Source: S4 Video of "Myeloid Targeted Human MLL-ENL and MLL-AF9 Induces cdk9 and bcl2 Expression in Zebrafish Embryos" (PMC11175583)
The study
The authors inject one-cell zebrafish embryos with a construct that drives a human leukemia fusion gene, MLL-ENL or MLL-AF9, from the myeloid lysozyme C (lyz) promoter, and examine myeloid development in these transient transgenic embryos.

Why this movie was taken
It is part of a check on blood flow in injected embryos; a separate movie shows wild type. A live, anaesthetised and immobilised embryo injected with lyz:MLL-ENL is filmed at 72 hours post fertilization. It carries spi1b:GFP (Gal4/UAS line), which marks myeloid progenitor cells and macrophages. Single grey-scale panel, apparently GFP epifluorescence on a stereo microscope; brighter means more signal. After filming, embryos were fixed and tested for MLL expression. The construct also carries a lens EGFP marker. There are 90 frames; frame interval, scale and orientation are not given, and no structures are labelled in the frames.

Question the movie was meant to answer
How do the spi1b:GFP positive cells behave in an MLL-ENL injected embryo, and which of them, if any, change position?

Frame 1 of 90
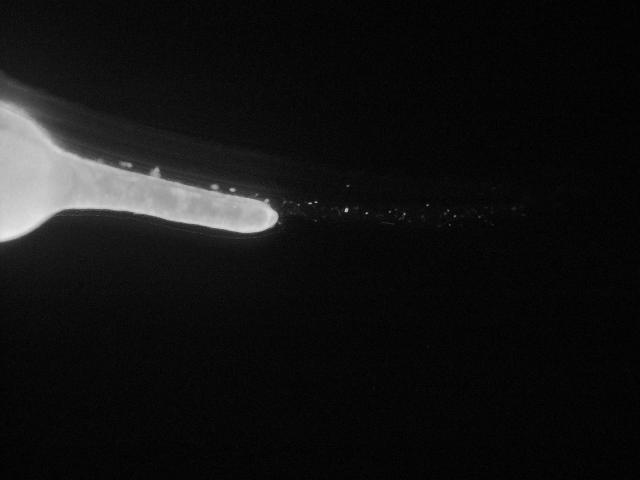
The tail of this 72 hpf embryo holds a working blood-forming site, the caudal hematopoietic tissue, where stem and progenitor cells lodge in a venous plexus between the caudal artery and vein. From other work, Spi1b (Pu.1) drives myeloid fate here, and its progeny either stay in the niche, crawl through tissue, or enter the blood, which the heart pumps tailward in the artery and returns through the veins. In this embryo the lyz promoter should add MLL-ENL to myeloid cells, mosaically because the transgene is transient. The movie tests whether spi1b:GFP cells remain lodged, migrate, or are carried by flow.

At the start, spi1b:GFP cells populate the ventral tail as a narrow band of separate points beginning just behind the yolk extension, matching the caudal hematopoietic tissue. Their uneven brightness probably reflects differing reporter levels, mosaic UAS expression and depth. A few larger GFP-positive bodies sit along the dorsal border of the yolk extension, near the gut and axial veins; they could be myeloid cells or clusters, or non-blood cells expressing the reporter. The yolk's glow is probably largely autofluorescence, hiding any cells over it. One frame cannot separate resident from circulating cells, nor show which carry MLL-ENL.

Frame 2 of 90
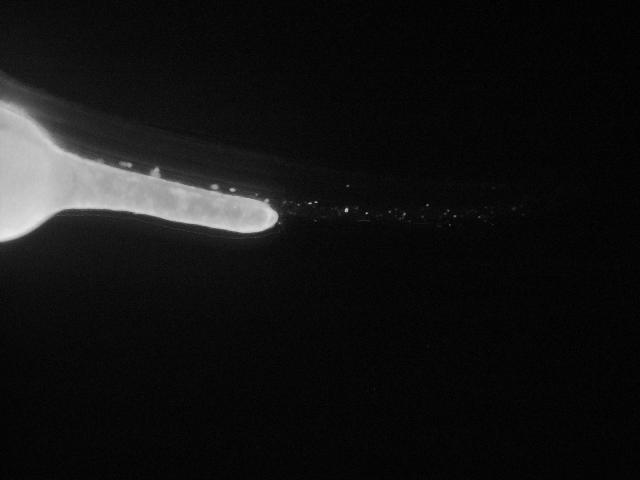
Most spi1b:GFP cells stay lodged over this interval. The brightest cells in the caudal hematopoietic tissue, the isolated cell just dorsal to it and the larger bodies along the yolk extension all keep their places relative to one another. This fits retention by niche endothelium and stroma, or macrophages resident in the tissue, though one interval is too short to exclude slow crawling.

A possible exception lies at the ventral edge of the niche, where the caudal vein should run. A faint, elongated GFP signal there in the first frame is gone from that spot, and a similar short streak now lies closer to the yolk extension. If this is one cell, it moved headward, the direction of venous return, and its drawn-out shape would be blur from fast travel during the exposure. It could equally be two different cells caught in passing, so flow is suggested but not yet established. Nothing here shows whether any of these cells express MLL-ENL.

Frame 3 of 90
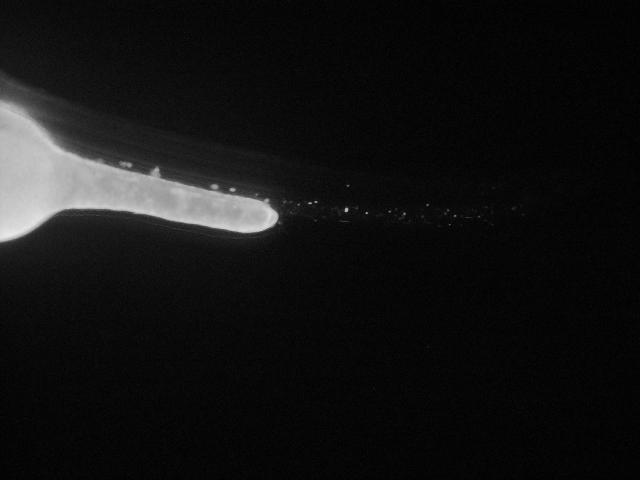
Blood flow now looks the more likely carrier of at least one spi1b:GFP cell. The faint, drawn-out signal at the ventral edge of the caudal hematopoietic tissue has shifted again toward the yolk extension, staying on the same line. Three successive positions in one direction favor a single cell riding headward in the caudal vein over unrelated cells caught by chance, although its identity between frames is still inferred. A crawling macrophage would more likely change shape and course, but without the frame interval speed cannot settle this. Another short streak in the posterior niche could be a second moving cell, but it has no track yet.

The brighter niche cells, the isolated cell dorsal to them and the bodies along the yolk extension hold their places, so most of the visible population remains lodged. The slight change in the paired bodies' outline is too small to count as movement.

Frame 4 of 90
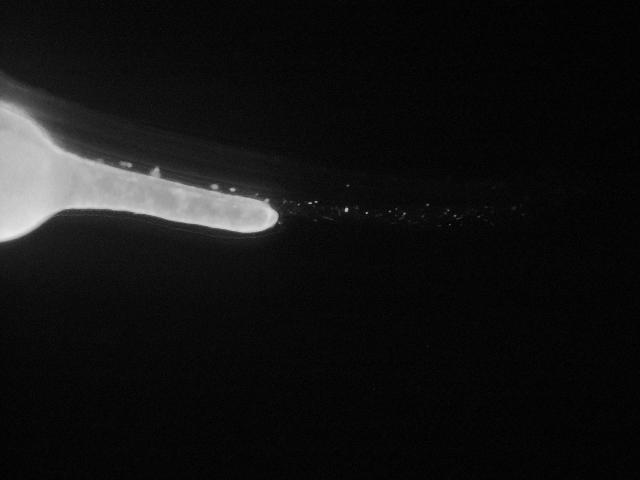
The caudal vein is probably still carrying the same spi1b:GFP cell headward, now along a rising path. Its faint streak has advanced again toward the end of the yolk extension and tilts dorsally at its leading end, where the vein should climb over the gut outlet to join the posterior cardinal vein. The streak's length is a large fraction of the step between frames, as expected for blur from a cell moving through much of the exposure, and this weakens the case for a crawling macrophage. A faint spi1b:GFP cell just ahead of it along the ventral edge stays put, so tissue movement cannot explain the advance.

The streak noticed in the posterior niche now has a second position, a step headward of the first and tilted toward the ventral edge, so a second labelled cell is probably draining into the same vein. Two fainter signals between the two cells, close to the noise, also lie a step farther headward than before and may be dimmer cells in the same stream. The brighter niche cells and the bodies along the yolk extension remain lodged.

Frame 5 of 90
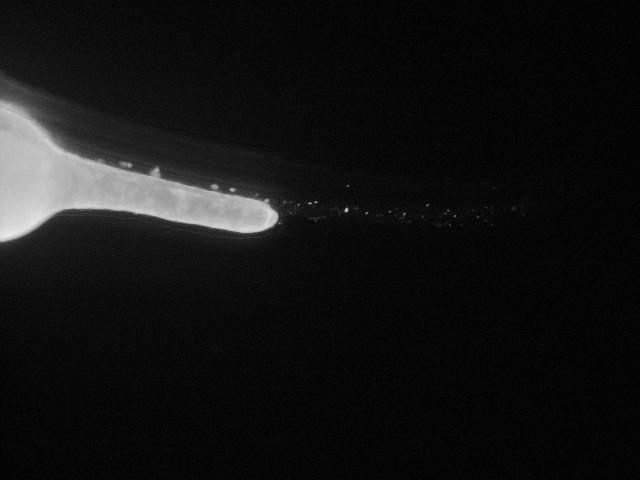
The caudal vein very probably is carrying this spi1b:GFP cell. Its streak has moved headward again and now passes just dorsal to the faint cell that stays put on the ventral edge of the caudal hematopoietic tissue. Passing it without either cell shifting the other fits one cell in flowing blood and the other held at the vessel wall or in nearby tissue. The new streak starts about where the last one ended, as expected if the same cell moved through most of the exposure. Its steps have shortened since the first interval, so it is not speeding up here; pulsatile flow or a wider channel could slow it. The streak is now nearly level, so the climb toward the posterior cardinal vein that I inferred from its tilt is not yet supported.

The second cell has moved on too. Its streak has left the posterior niche for the ventral edge and lies farther headward, so it has now advanced in two successive steps and joins the same venous path. The fainter signals ahead of it also keep moving headward. Several spi1b:GFP cells are therefore in venous blood at once, while the brightest niche cells and the bodies along the yolk extension remain lodged.

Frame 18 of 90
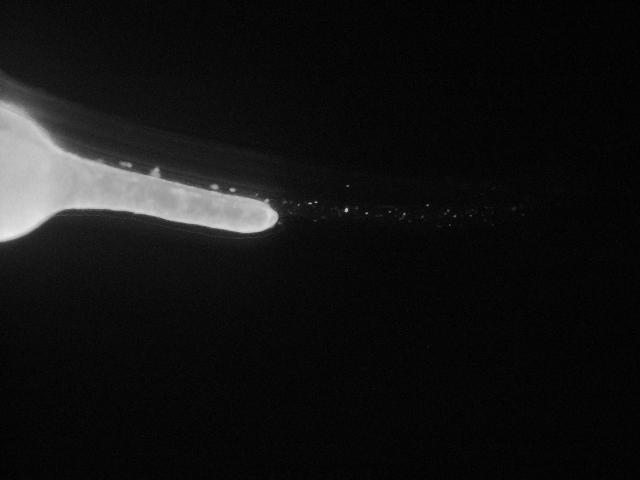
The circulation carries spi1b:GFP cells both ways through this tail. The first venous cell climbs around the end of the yolk extension and is last seen along its dorsal border, the route expected into the posterior cardinal vein. The second follows it along the ventral edge and nears the yolk extension by frame 13, with two fainter cells ahead of it. From frame 16 another cell runs the opposite way, tailward along the dorsal border of the niche, as expected in the caudal artery. Its steps differ about twofold between frames, and the lodged cells bob slightly in a regular rhythm of about four frames, probably the heartbeat. If so, this interval spans only about three beats.

One bright cell in the posterior niche is neither lodged nor swept along. It creeps headward by about two of its own widths, far more slowly than the venous cells, while its neighbours hold position. It is probably rolling along or loosely tethered to the vein wall; two cell widths in three beats is too fast for ordinary crawling. The brightest niche cells, the isolated dorsal cell, the faint ventral-edge cell and the bodies along the yolk extension stay lodged.

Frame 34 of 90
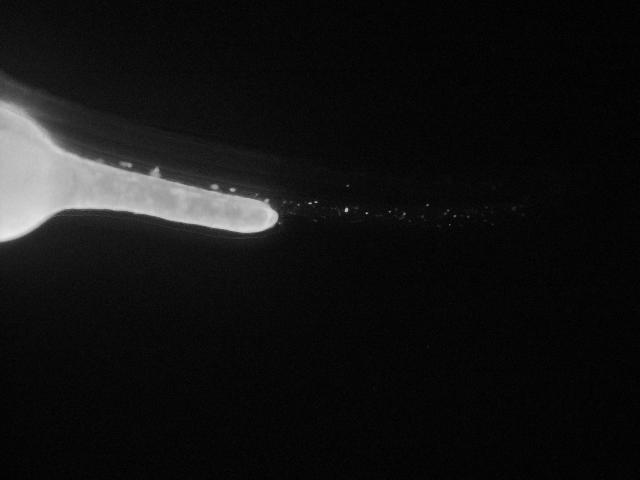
Blood carries one spi1b:GFP cell from artery to vein in full view. The cell that was running tailward along the dorsal border reaches the end of the labelled niche, turns ventrally around frame 24, and comes back headward along the ventral edge. By now it has returned to about the level of the brightest niche cell. Out and back it advances in alternating long and short steps, as expected for flow driven by heartbeats, and its turn shows that the arterial and venous limbs connect near the tail tip. A second cell follows tailward along the arterial path from about frame 23. The circulation is therefore working, though it is labelled by only a few cells at a time.

The slow cell in the posterior niche moves headward by less than its own width, even as the returning cell streams past close beside it. This fits a cell held back at the vessel wall by transient adhesion while others travel in the current. The brightest niche cell, the scattered bright cells, the isolated dorsal cell and the bodies along the yolk extension keep their positions through the passing flow, so they are probably attached to endothelium or stroma, or sit outside the lumen.

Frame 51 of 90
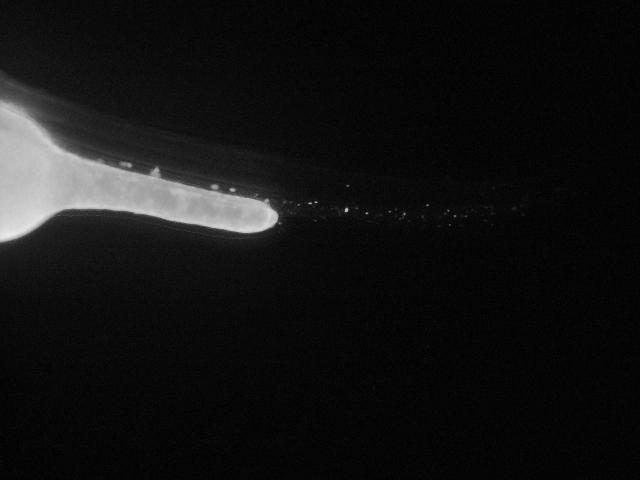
The caudal vein keeps draining spi1b:GFP cells past a lodged population. The cell that came back from the artery reaches the end of the yolk extension and climbs dorsally around it by frame 38, the same way out as the first cell. Another appears in the posterior niche at about frame 35, runs the whole ventral edge and leaves by the same climb near frame 50. A dimmer one is now midway along the vein. Fainter cells also pass tailward along the arterial path, so labelled cells are both arriving and leaving.

The slow cell in the posterior niche moves headward by less than one of its own widths, and the fast cell passes almost over it at frames 36 to 37 without dragging it along. It therefore lies in or against the same channel but is held back, as a cell rolling or tethered on endothelium would be. The faint cell on the ventral edge is also passed and does not shift. With the brightest niche cell, the isolated dorsal cell and the bodies along the yolk extension, it remains lodged.

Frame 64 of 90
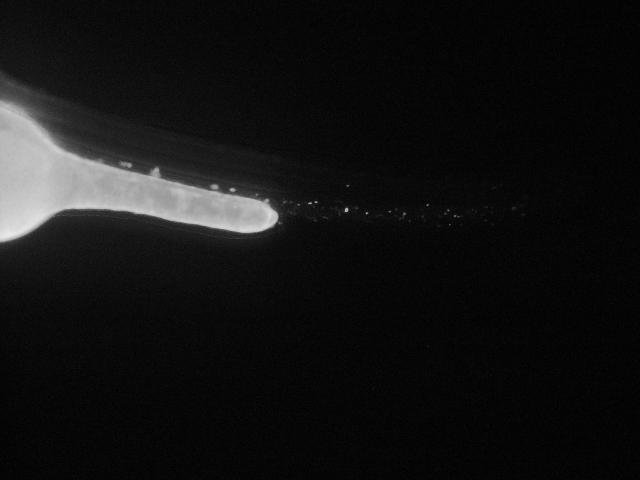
The caudal vein carries several spi1b:GFP cells in close succession. The dim cell seen midway earlier leaves around the end of the yolk extension by frame 59. Two more, which enter the ventral edge together at about frames 55 to 56, travel headward one behind the other, and a third follows them from frame 60. All three are on the ventral edge now, the leading two beside the faint cell that stays in place there. Successive positions make the headward direction clear, so labelled cells in the blood are few but frequent, whether newly released from the niche or recirculating.

The slow cell in the posterior niche has also moved headward by about two of its widths, about half of it in a sudden step just before this frame, and now lies against a cell that has not moved. Slow creep broken by a jump fits bonds to the vessel wall that hold and then give way under flow, although no vessel wall is visible here. The brightest niche cell, the scattered bright cells, the isolated dorsal cell and the bodies along the yolk extension keep their spacing.

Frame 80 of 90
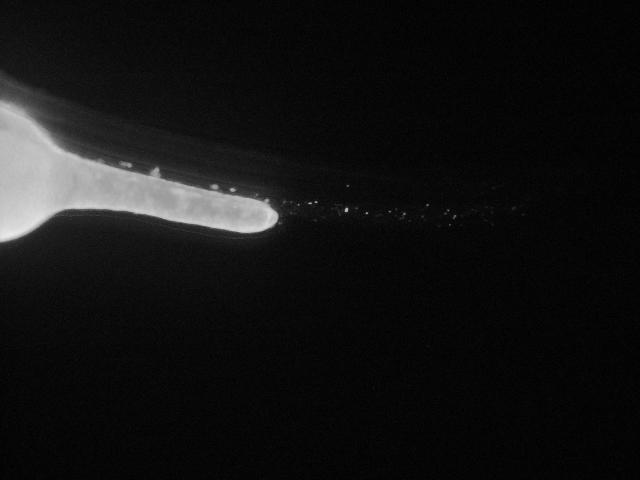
The stream of spi1b:GFP cells thins and then resumes from the arterial side. The three venous cells leave around the end of the yolk extension by about frame 69. For a few frames almost no moving labelled cell can be made out; one dim cell then travels headward along the ventral edge. From frame 76 a bright cell enters above the end of the yolk extension and runs tailward along the dorsal border, mostly in short steps with one long one. The lull probably means that no labelled cell happened to pass, because flow is evident again on both sides of it.

The slow cell slips headward past its fixed neighbour on that cell's ventral side, by about one cell width. The neighbour is not displaced, so the two are separate cells with different attachments. The brightest niche cell, the pair near the end of the yolk extension, the scattered posterior cells, the isolated dorsal cell and the bodies along the yolk extension stay put, and a faint signal persists where the ventral-edge cell lay. The niche has neither visibly emptied nor filled. Whether this reflects MLL-ENL or normal niche behavior cannot be judged from this embryo alone.

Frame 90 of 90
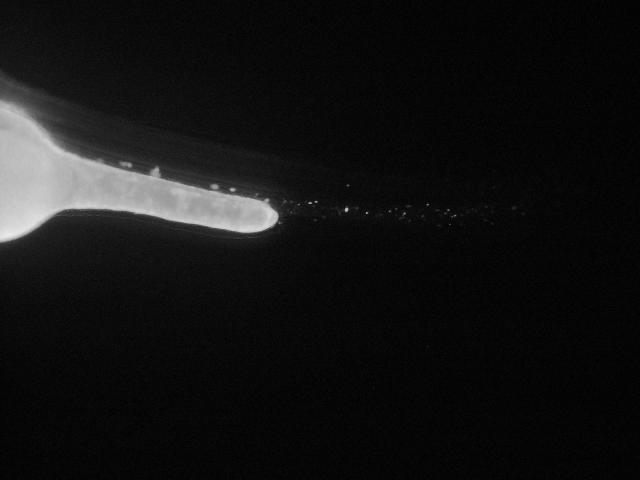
Arterial blood brings two spi1b:GFP cells tailward as the movie ends. The cell that entered at about frame 76 continues along the dorsal border into the posterior niche, and a second follows from about frame 84. Each alternates long steps with short ones about every four frames, in rhythm with the slight bobbing of the lodged cells, so the heart is probably driving both. Their short steps leave compact, cell-sized spots and their long steps leave faint streaks, which explains why such cells are easy to miss. A dim cell also runs headward in the vein until about frame 83.

Over the whole movie, then, most labelled cells stay put, several travel in the blood in both directions, and one in the posterior niche moves slowly headward by about seven of its own widths. It barely advances in this last interval. The brightest niche cell, the close pair behind the yolk extension, the isolated dorsal cell and the bodies along the yolk extension have not changed position. Circulation works in this embryo and carries spi1b:GFP cells. Which cells express MLL-ENL, and whether it alters how many circulate, cannot be read here.

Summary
The caudal hematopoietic tissue lodges blood progenitors in a venous plexus; in other work, their myeloid progeny stay, crawl through tissue or enter the blood. Here spi1b:GFP cells show three behaviors at once. Most stay lodged from frame 1 to 90: the brightest niche cell, the close pair behind the yolk extension, the isolated dorsal cell and the bodies along the yolk extension do not change position. Others travel in blood throughout. At least nine run headward along the ventral edge, the path of the caudal vein, and those that can be followed leave by climbing around the end of the yolk extension. At least four run tailward along the dorsal border, the path of the caudal artery. One is followed from artery to vein, turning near the tail tip at about frame 24. A third kind is a single bright cell in the posterior niche that creeps headward by about seven of its own widths over the whole movie, roughly fifty times slower than the venous cells. Lodged cells bob slightly with a period of about 4.1 frames, and cells in flow lengthen their steps at a similar period, probably once per heartbeat. The movie then spans about 22 beats, perhaps eight seconds at the 171 beats per minute reported for this age (PMC13262856), longer if anaesthesia slowed the heart.

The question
The movie answers this well for one embryo. Most spi1b:GFP cells keep their places, a minority circulate in both directions, and one moves slowly along the venous side of the niche. Frames 1–13, 26–50 and 55–69 show venous return; frames 16–24 and 76–90 show arterial supply. Circulation therefore works in this MLL-ENL injected embryo and labelled cells enter it. The wild-type movie shows the same tailward and headward streams and a lodged majority, so no gross difference is evident, but one embryo each, with unknown frame intervals, cannot compare rates. Which cells express MLL-ENL is not shown here.

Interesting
1. The slow posterior niche cell is probably rolling on, or intermittently tethered to, vein endothelium. It moves only headward, fast cells pass right beside it, and it jumps about one width at frame 64 before slipping past a fixed neighbour. Crawling is unlikely: wound-directed neutrophils in larvae average about 15 µm per minute (PMC10427629), only a few micrometres over this many heartbeats. High confidence in the movement, moderate in rolling. A wild-type niche cell also moves slowly headward, so this need not depend on MLL-ENL. Test with timed imaging in a vessel-reporter line and by blocking selectins or integrins.

2. The faint ventral-edge cell stays in place while several cells stream past it, and a signal persists there through frame 80. It may adhere to the vein wall or lie just outside. High confidence that it stays, low on the reason. Test by imaging vessel walls, then stopping the heart or blocking adhesion.

3. The larger GFP-positive bodies beside the yolk extension never move. They could be resident macrophages, clusters, or non-blood cells expressing the Gal4/UAS reporter. High confidence that they are immobile, low on identity. Test by co-labelling with mpeg1 and lyz reporters and comparing uninjected siblings.

